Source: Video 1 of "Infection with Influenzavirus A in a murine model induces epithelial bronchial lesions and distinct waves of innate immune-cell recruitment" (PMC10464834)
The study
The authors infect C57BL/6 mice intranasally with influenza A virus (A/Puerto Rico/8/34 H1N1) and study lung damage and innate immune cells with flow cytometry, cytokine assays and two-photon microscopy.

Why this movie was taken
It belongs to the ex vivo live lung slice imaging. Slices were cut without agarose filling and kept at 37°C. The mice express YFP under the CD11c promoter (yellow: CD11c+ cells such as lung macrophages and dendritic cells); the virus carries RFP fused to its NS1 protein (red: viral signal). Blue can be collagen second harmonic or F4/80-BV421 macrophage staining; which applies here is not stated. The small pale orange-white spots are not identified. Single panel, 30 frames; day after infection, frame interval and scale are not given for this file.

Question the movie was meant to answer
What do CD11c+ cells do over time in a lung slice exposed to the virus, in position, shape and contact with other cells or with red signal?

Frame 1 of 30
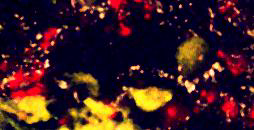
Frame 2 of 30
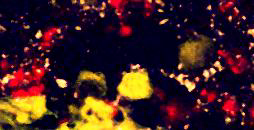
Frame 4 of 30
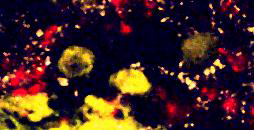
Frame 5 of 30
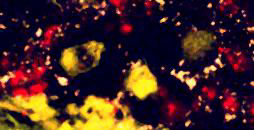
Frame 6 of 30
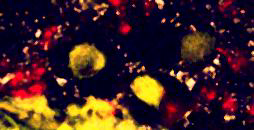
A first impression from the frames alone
The neighbour repeatedly opens, closes and re-forms a rounded YFP-poor hollow, which could be a cup around an unlabelled object. Seen: the hollow goes from an arch (1-2) to a ring (4), fills (6), becomes a wide ring (9), a crescent (12), mottled (13), then a crisp crescent (23-26) and a partly filled cup (27-30). The cavity travels with the cell and is often rounded. From about frame 12 it mostly faces the virus-positive margin or the tissue below it. Known: phagocytes form macropinocytic ruffles, phagocytic cups and large efferosomes. Inference: beyond the fluid-sampling cup in the notes, the cell may be trying and failing to wrap an unlabelled round target, such as a dying RFP-negative epithelial cell or a neutrophil. That would look empty in these channels. A body folded over tissue relief, or a tilting section through a nucleus or vacuole, could look similar.

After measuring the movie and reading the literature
A lung macrophage with a shifting dark hollow
One moving immune cell in an influenza-infected lung slice shows a dark hollow of changing shape and size, but whether it is a dim compartment inside the cell or a cup around something unseen cannot be settled from this single movie.

The tests that would identify this hollow, a z-stack and nuclear, membrane or target labels, cannot be run on this file. The one check possible here was mixed: hollow signal exceeds blur-matched outside pixels in 13 of 22 frames and not in 9, including the arches of frames 25 and 26.

What is seen is in one cell. A round, weakly CD11c-positive cell beside a virus-positive margin carries a YFP-poor hollow that moves with it. The low-YFP fraction exceeds 0.18 in 28 of 30 frames, against 0 of 8 in the bright neighbour and 1 of 12 in Video 2's dim round cell. Ranges overlap, and several frames are distorted by segmentation, but dimness alone rarely makes such a hollow.

The hollow changes from arch to ring to crescent to arch. Its area is not constant: 80-648 px, CV 0.45, median diameter about 6.1 um, with frames 7, 15, 29 and 30 nearly filled. Frame 6, said to be filled, is not by this measure. So changing shape is confirmed; true opening and closing is not. In Figure 4, at lower contrast, dim yellow and a faint edge appear in panels where the movie looks emptier, and Figure 5's copy of frame 3 looks dim-filled too. That is judged by eye. Focus or gain also shifts, with an abrupt brightening at frame 21. Yet frames 23-26 change shape under steady static brightness, so some real deformation is likely.

I favour a dim compartment within the cell, nucleus or vacuole, seen through one changing plane, at about 50%. Against it stand the size variation, the near-empty arches, the neighbours without a hollow, and the fact that free YFP normally enters nuclei. A cup around an unseen target is about 20%; a bent cell about 15%. No target was seen in any channel and no failed wrapping attempt was observed, so the cause is untested.

The paper shows the cell in Figures 4 and 5, calls it a CD11c-low macrophage, and in the text read does not mention the hollow. Nearest is PMC3606384, with dim, round, motile cells in H1N1-infected CD11c-eYFP lung; PMC7262594 shows true cups around labelled targets in flies. What remains new is a description of one hollow in one cell, of low interest.

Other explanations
1. Cup or phagosome around an unlabelled round target, about 20%. For: leukocyte-sized median 6.1 um; horned arches in 23-26 with near-lumen core; not stable in other cells. Against: no target visible in any channel (core red 3-71 follows YFP, blue near lumen); none seen arriving or leaving; dim fill in Figure 4.
2. Cell bent or lobed over lumen, tissue relief or debris, in one plane, about 15%. For: hollow faces wall or tissue in many frames from 10; frames 25-26 look open. Against: closed rings in open lumen in 4 and 9.
3. Macropinocytic or ruffling cup, about 10%. For: spiky, lobed margin in 5, 8, 25. Against: half the cell's width across frames about 2 min apart is large and slow (established knowledge; interval from Figure 4); no fluid tracer.
4. Pure display or compression artefact, about 5%. For: display dims hollow contents. Against: hollow also appears in Figures 4 and 5, and rarely in the similarly dim control (1 of 12 frames).

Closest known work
Nearest: PMC3606384 (opened in passages): two-photon CD11c-eYFP lung with H1N1; eYFP-dim, spherical, faster macrophage-like cells, one probing an alveolar space. Same cell type and setting; no hollow in passages read. Left as new: only the description of a shape-changing hollow in one such cell.
PMC7262594 (opened in passages): fly macrophages wrap labelled dead epithelial cells in cups; arp3 and scar mutants nibble for hours. Similar shape, but target shown, and in flies.
PMC3458805 (opened in passages): living lung slices of CD11c-EYFP mice, z-stacks each minute; uninfected airway dendritic cells, no hollow in passages read.
PMC7822748 (opened in passages): lung macrophages are strongly autofluorescent; does not show dark nuclei.
PMC8355319, PMC8585483 (abstracts only): macropinocytic and phagocytic cups in cultured cells.

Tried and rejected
Opening angle by ray casting: neighbouring tissue and hull-cut arches give false closure. A first claim that hollow size is constant at 6-7 um came from six chosen frames; all 30 frames give CV 0.45, so dropped. A first claim that core signal exceeds the lumen in most frames did not control for blur; the matched test gave 13 of 22. Periodicity: not measurable with this segmentation. Lateral drift as cause: shifts mostly under 1.5 px except frames 1-2. Figure pixels were not on disk, so dim fill there is by eye.

